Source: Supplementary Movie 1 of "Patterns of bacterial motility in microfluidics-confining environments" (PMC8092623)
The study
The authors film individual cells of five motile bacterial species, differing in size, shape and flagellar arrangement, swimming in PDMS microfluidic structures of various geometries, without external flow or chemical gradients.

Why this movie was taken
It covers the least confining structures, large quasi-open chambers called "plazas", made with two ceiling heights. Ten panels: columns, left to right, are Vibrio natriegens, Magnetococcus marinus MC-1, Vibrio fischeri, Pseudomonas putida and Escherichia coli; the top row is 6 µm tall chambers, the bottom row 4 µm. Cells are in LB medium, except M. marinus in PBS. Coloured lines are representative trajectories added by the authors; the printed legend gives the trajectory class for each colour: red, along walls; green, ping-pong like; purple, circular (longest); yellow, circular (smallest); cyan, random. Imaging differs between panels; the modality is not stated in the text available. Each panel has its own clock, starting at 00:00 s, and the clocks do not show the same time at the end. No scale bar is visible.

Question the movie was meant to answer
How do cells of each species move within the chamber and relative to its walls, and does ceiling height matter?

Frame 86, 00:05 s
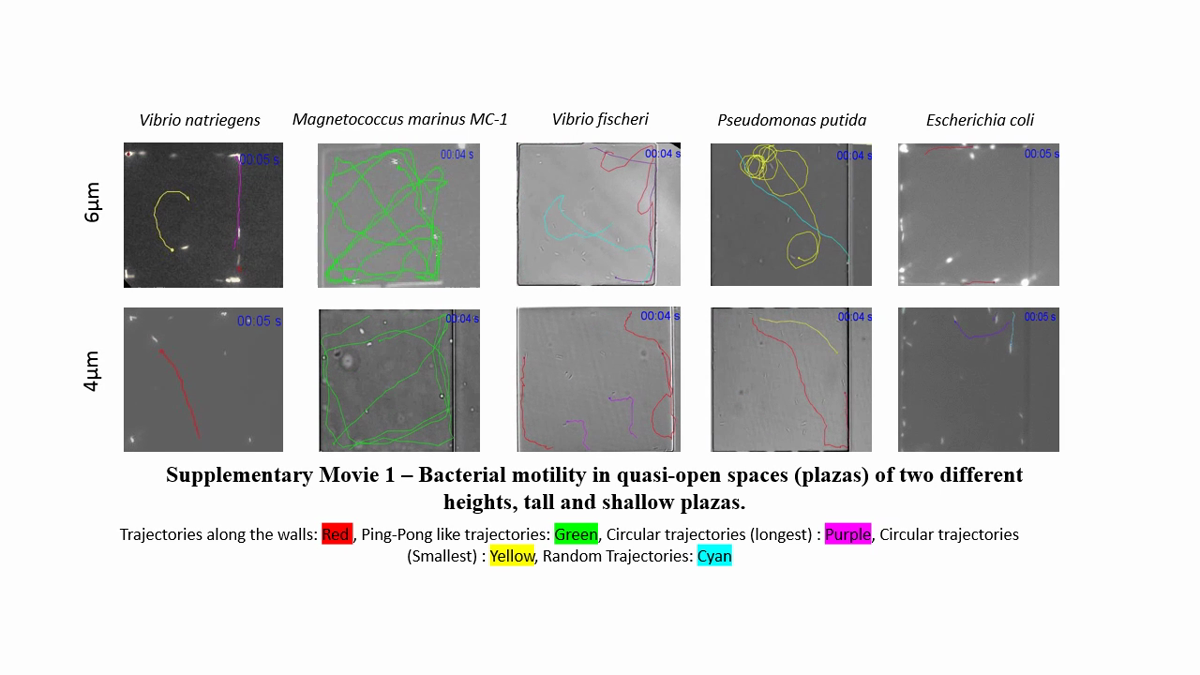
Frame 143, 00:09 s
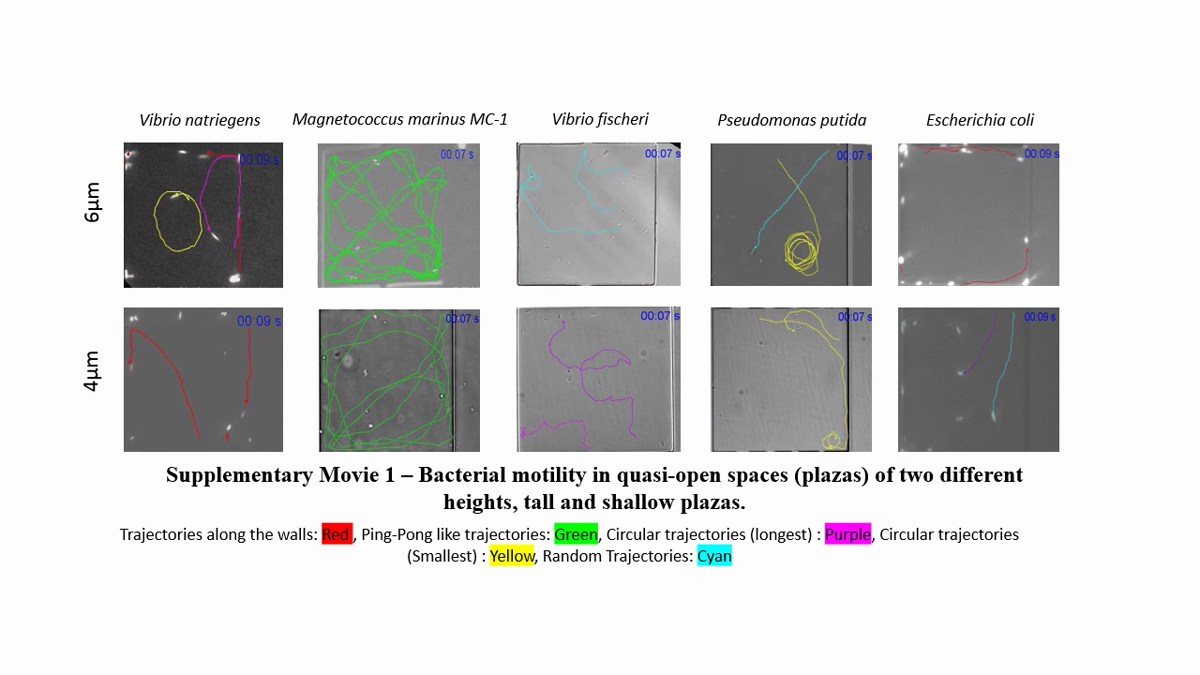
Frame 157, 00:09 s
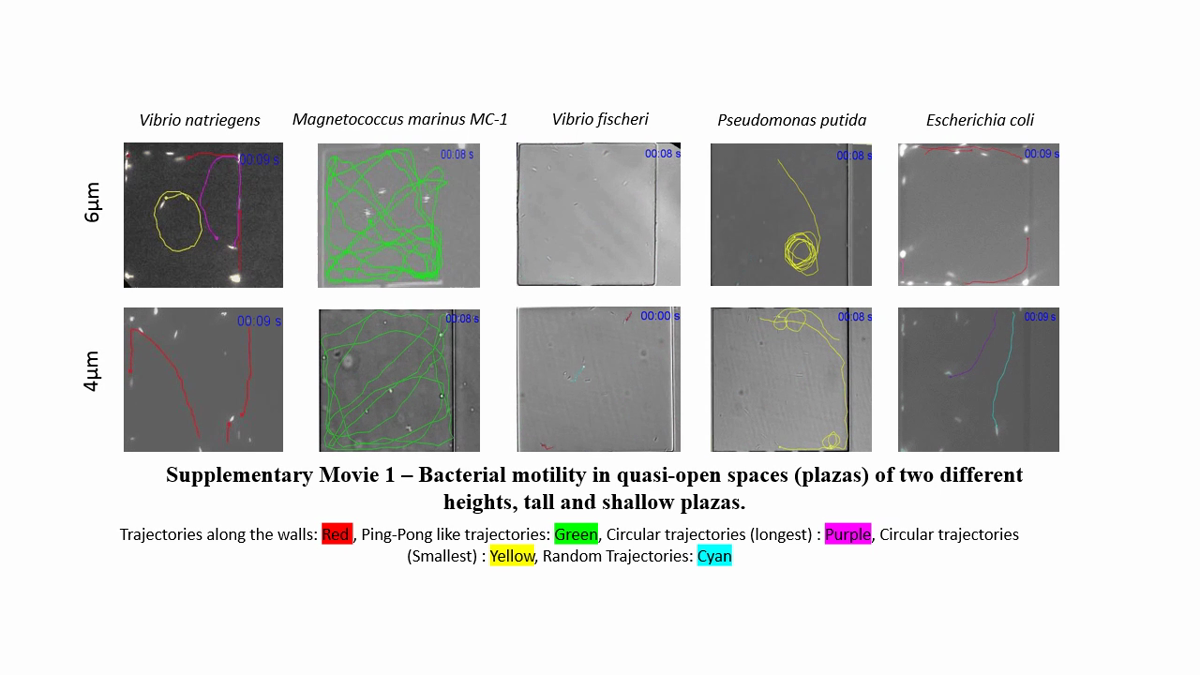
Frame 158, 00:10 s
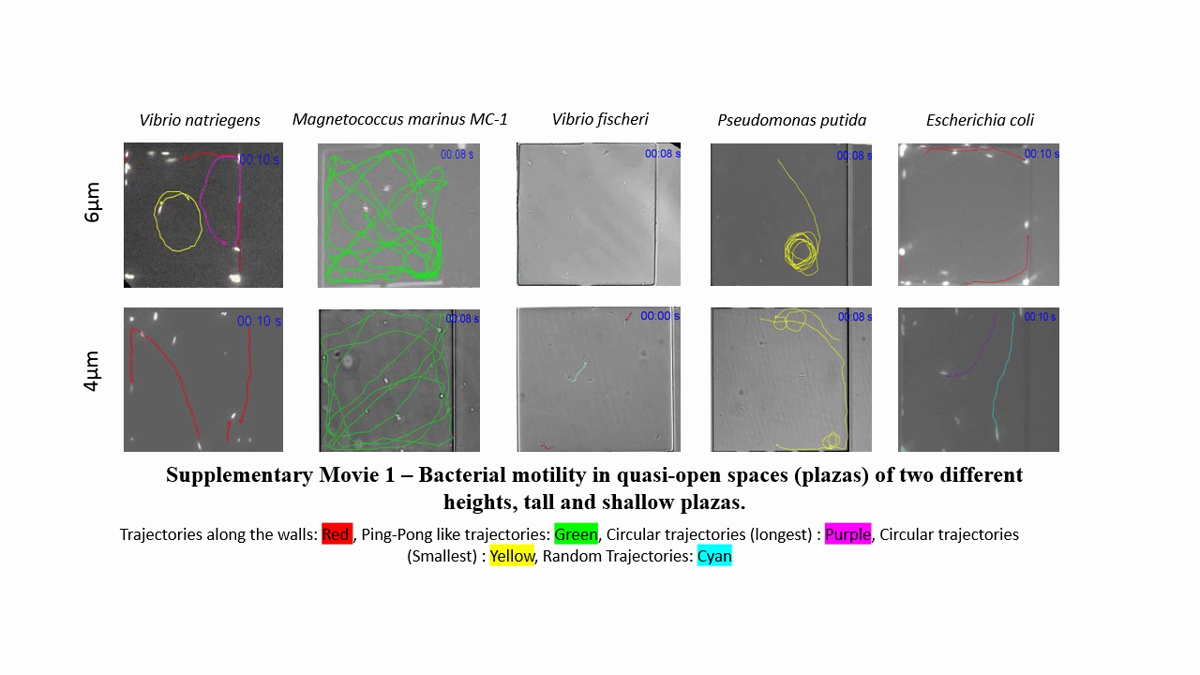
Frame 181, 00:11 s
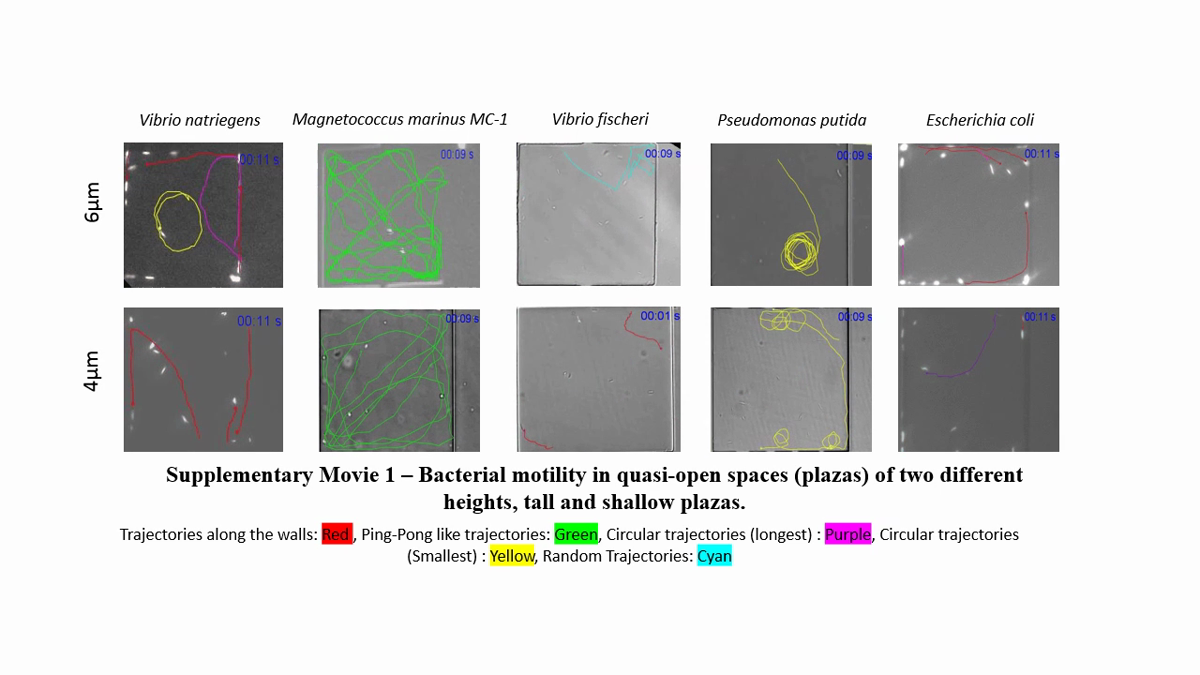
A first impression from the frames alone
Wall releases in tall-chamber V. natriegens share one handedness, and perimeter swimming runs with the wall on the side the cell turns away from. Seen: the free interior cell circles counterclockwise on screen. The tracked perimeter swimmer also circuits counterclockwise, so the wall is on its right while near-surface curvature would steer it left, off the wall. The clear releases all go left, at or shortly before a corner: the wide-looper after the upper corner (about 5-7 s), the perimeter cell near the end of the top wall (about 11-13 s), a wall-follower below the upper corner (about 21-22 s), and a cell leaving the top wall (about 26-27 s). Established: torque from floor or ceiling gives near-surface swimmers a turning sense that can press them onto a side wall on one hand and peel them off on the other. Inference: side-wall alignment here outlasts an opposing torque for long stretches, and release is a chiral corner-cutting process rather than random escape. In the shallow chamber wall-followers travel the perimeter in both directions, so handedness may be mixed there.

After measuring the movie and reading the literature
Wall-hugging bacteria mostly circle like free ones
In one movie of a tall chamber, the roughly six freely swimming Vibrio natriegens that could be followed all curved counterclockwise on screen, and most wall-followers (26 of 31 runs) went round the walls in that same sense, but some went the other way, departures were not tied to corners, and the cause was not tested.

Two limits come first. The movie carries no depth, so no floor, ceiling or sidewall torque can be tested. And my own preferred account, tested directly, gets only weak support.

Rod-shaped swimmers near a flat surface curve one way, and the opposite surface gives the opposite turn. The reader saw tall-chamber V. natriegens curve counterclockwise, circuit the walls counterclockwise and peel off leftwards near corners, and inferred sidewall alignment resisting an opposing torque.

I removed repeated display frames, tracked cells and unwrapped the perimeter into a kymograph. The turning sense holds: 9 of 9 usable interior segments, about six distinct cells, curve left. The wall bias is a majority, not a rule: 26 of 31 runs have the wall on the right, and after chaining tracks into likely cells 17 of 20, or 11 of 12, single-sense chains do. Some cells follow long stretches clockwise.

The release claims are weaker. A cell with a wall on its right can leave only leftwards. Of seven departures, none starts shortly before a corner and one starts in a corner; others are just past a corner, mid wall, or at the upper opening. One follows a reversal. I do not support corner-cutting.

Does the wall side need a special cause? A minimal simulation without wall torque sends counterclockwise circlers onto walls mostly wall-on-right. Six real arrivals could be checked: two came in on the right, two head-on, two on the left. Four then ran with the wall on the right, one on the left, one merged with a neighbour. That is compatible with encounter geometry plus alignment on contact, but the two left-hand arrivals count against it and six is few. Floor/ceiling sorting stays open; brightness gave no support.

The bias does not repeat elsewhere in the movie: V. natriegens at 4 µm has 5 against 11 runs, E. coli 15 against 22 and 3 against 14. Movie S2 could not test it.

The source describes alternation between walls and circles and plots signed curvature, counterclockwise-leaning in the tall chamber and near zero in the shallow one, without comment on sign. Its 3D tracks near walls lie at several heights and carry no direction. I found no wall-side analysis. The nearest paper I opened shows E. coli in closed cavities with spirals and wall circuits sharing one sense; in lanes E. coli prefers the opposite wall side.

Verdict: a majority bias in one chamber, a new species for a known pattern, cause untested; the torque-resisting, chiral-release reading is not supported.

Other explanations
(a) Floor/ceiling sorting (about 20%): a sidewall's chiral torque carries wall-on-right cells toward the horizontal surface where free cells turn counterclockwise, wall-on-left cells to the other. For: opposite surfaces give opposite turns (established); the shallow panel is mixed. Against: brightness, a weak focus proxy, does not separate the two hands (26 vs 5 runs, Mann-Whitney p=0.42). Needs depth; cannot be run. (b) Sidewall alignment outlasting an opposing torque, with chiral corner-cutting release (the reader's; about 10%). Long right-wall runs fit; against it, left-wall runs exist, 0 of 7 departures lie just before a corner, and published 3D perimeter tracks lie at several heights (Fig. S7), so an opposing floor or ceiling torque is not shown. (c) Few cells, repeat counting, focal-plane selection or starting conditions in one movie (about 25%): E. coli and 4 µm panels do not repeat the bias. (d) A mirrored camera flips both senses together and cannot create the relation.

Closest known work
Nearest, opened: PMC11753501. E. coli in closed PDMS microcavities swims clockwise along the wall, also in rectangular traps; in 25 µm cavities clockwise interior spiralling alternates with clockwise wall swimming; rare counterclockwise cells. Same: free and perimeter sense agree (mirror image; that the outer wall is then on the side turned away from is my inference). Differs: species, much smaller cavities, no release analysis in the text read. Left as new: the same relation as a majority in V. natriegens in a 100 µm chamber, one movie. Opened: PMC13078776, E. coli on lane surfaces circles clockwise and swims on the right-hand side, i.e. the opposite wall side; its simulation aligns cells with the wall on collision. PMC4438609, abstract only: turning sense and curvature depend on surface slip. DiLuzio 2005 and the source's ref 39 were not opened.

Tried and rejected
Peak brightness as depth proxy: no difference between hands. Wall side in Movie S2: too few cells. E. coli and 4 µm panels as repeats: mixed or opposite. Corner-linked release: 0 of 7 just before a corner. Direct arrivals test of the geometry account: 2 of 6 came in against it. Residence time by wall hand not estimated: corner dwelling breaks identities and only 5 left-hand runs exist.

